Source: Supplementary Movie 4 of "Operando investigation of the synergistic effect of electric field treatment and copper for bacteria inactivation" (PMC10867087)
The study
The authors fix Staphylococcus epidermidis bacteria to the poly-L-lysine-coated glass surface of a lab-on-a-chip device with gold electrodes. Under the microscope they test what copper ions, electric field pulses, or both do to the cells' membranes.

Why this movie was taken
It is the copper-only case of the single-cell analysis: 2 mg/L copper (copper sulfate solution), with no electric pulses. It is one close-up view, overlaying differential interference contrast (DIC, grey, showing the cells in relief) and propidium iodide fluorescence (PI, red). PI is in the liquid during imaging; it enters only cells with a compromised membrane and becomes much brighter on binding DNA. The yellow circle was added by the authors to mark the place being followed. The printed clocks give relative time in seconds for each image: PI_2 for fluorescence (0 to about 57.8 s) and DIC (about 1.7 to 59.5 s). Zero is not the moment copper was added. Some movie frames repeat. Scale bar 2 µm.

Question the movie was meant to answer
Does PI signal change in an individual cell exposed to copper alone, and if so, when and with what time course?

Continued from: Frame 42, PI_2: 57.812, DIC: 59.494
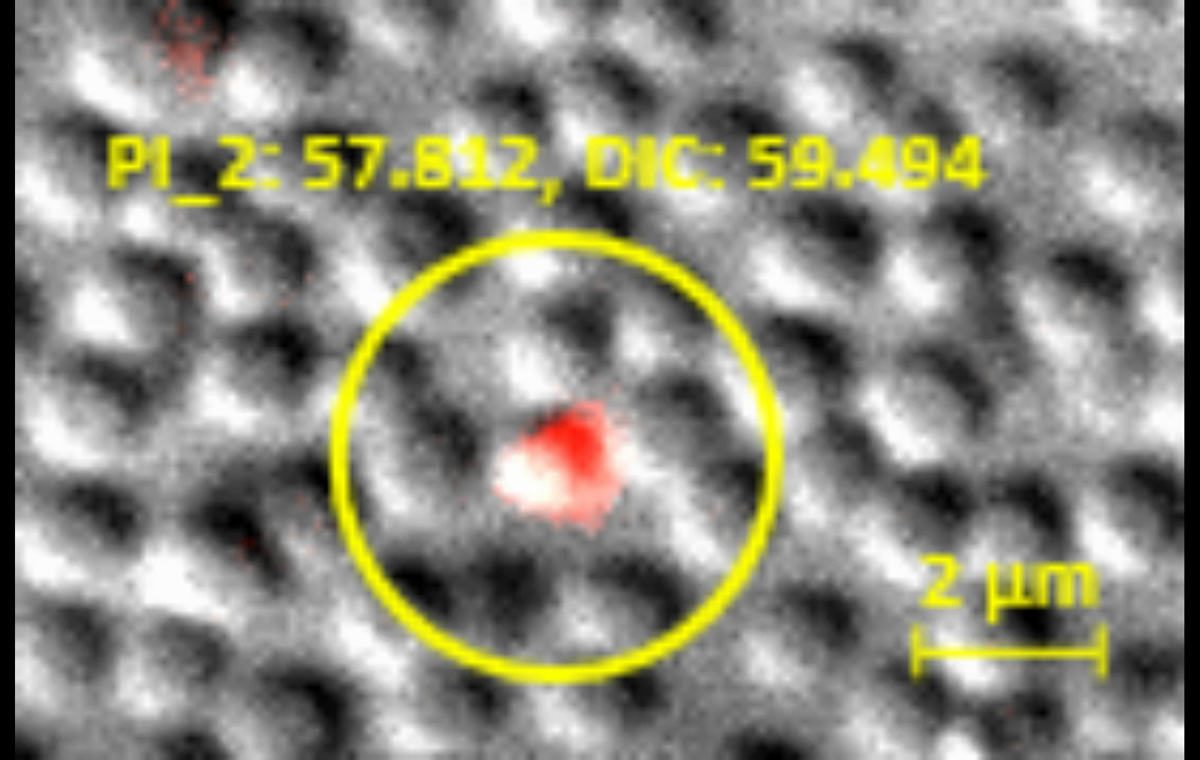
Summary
*Staphylococcus epidermidis* cocci rely on two layers: a porous wall that holds their shape and a plasma membrane that keeps ion gradients and excludes PI. PI reaching the chromosome therefore reports a membrane breach. At 0 s nearly all cells excluded the dye; one near the upper left edge was already weakly stained. The coccus at the centre of the circle had doubtful specks by about 7–10 s, a growing cluster from 13.6 s and a definite patch at 17.0 s. Its signal was nearly continuous by 23.8 s and kept intensifying. After about 44 s the centre was at the display limit, but the unsaturated margin went on brightening to 57.8 s. Such slow loading fits a small, lasting leak, perhaps made by copper damage to lipids or proteins. Slow binding to DNA is a weaker explanation, because in the study's pulse-only recording the followed coccus reached the display maximum within one to two seconds. The cell kept its outline without visible lysis, so its wall probably still held the chromosome. No neighbour developed lasting signal, so the membranes did not fail together.

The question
Yes: PI signal changes in one individual cell exposed to copper without pulses. The central coccus excludes PI at 0 s, is clearly positive at 17.0 s, fills in by 23.8 s and is intense at 44.2 s. Entry began at roughly 7–14 s on the clock and built up gradually for over 40 s, with no clear plateau by 57.8 s. The movie answers clearly whether and how signal rises, but only partly when: images are over three seconds apart, and the delay since copper addition is unknown. The late rate is uncertain because much of the cell is at the display maximum. One view without a copper-free control cannot prove that copper caused the breach.

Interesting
First, only one coccus among dozens newly loaded PI. In the wide view of the same recording the authors mark just two cells among well over a thousand, and only this one brightens strongly there. Cells may differ in copper export, wall state or growth stage, or chance may set the timing. The difference is clear here, its cause unknown. Long recordings with and without copper, using export mutants and a division-age marker, would test this.

Second, the early-stained cell stayed sparse and faded, while the central cell became far brighter. Stained cells over the electrodes also dimmed by nearly a fifth during the minute, so bleaching or lamp drift probably accounts for part of the fading. The cell may also have resealed, lost DNA, or carried DNA on its surface, which PI can stain in this species (PMC6482146). A second impermeant dye added later would test resealing; a permeant DNA stain would show DNA content, and varied illumination would test bleaching.

Third, the apparent levelling of the central cell after about 44 s is largely a display limit: its margin brightened by about half again. Loading may still have slowed somewhat, as DNA sites fill or the leak narrows, but the overlay cannot measure this. Unsaturated raw intensities, with a membrane-potential dye and varied PI concentration, could separate these.

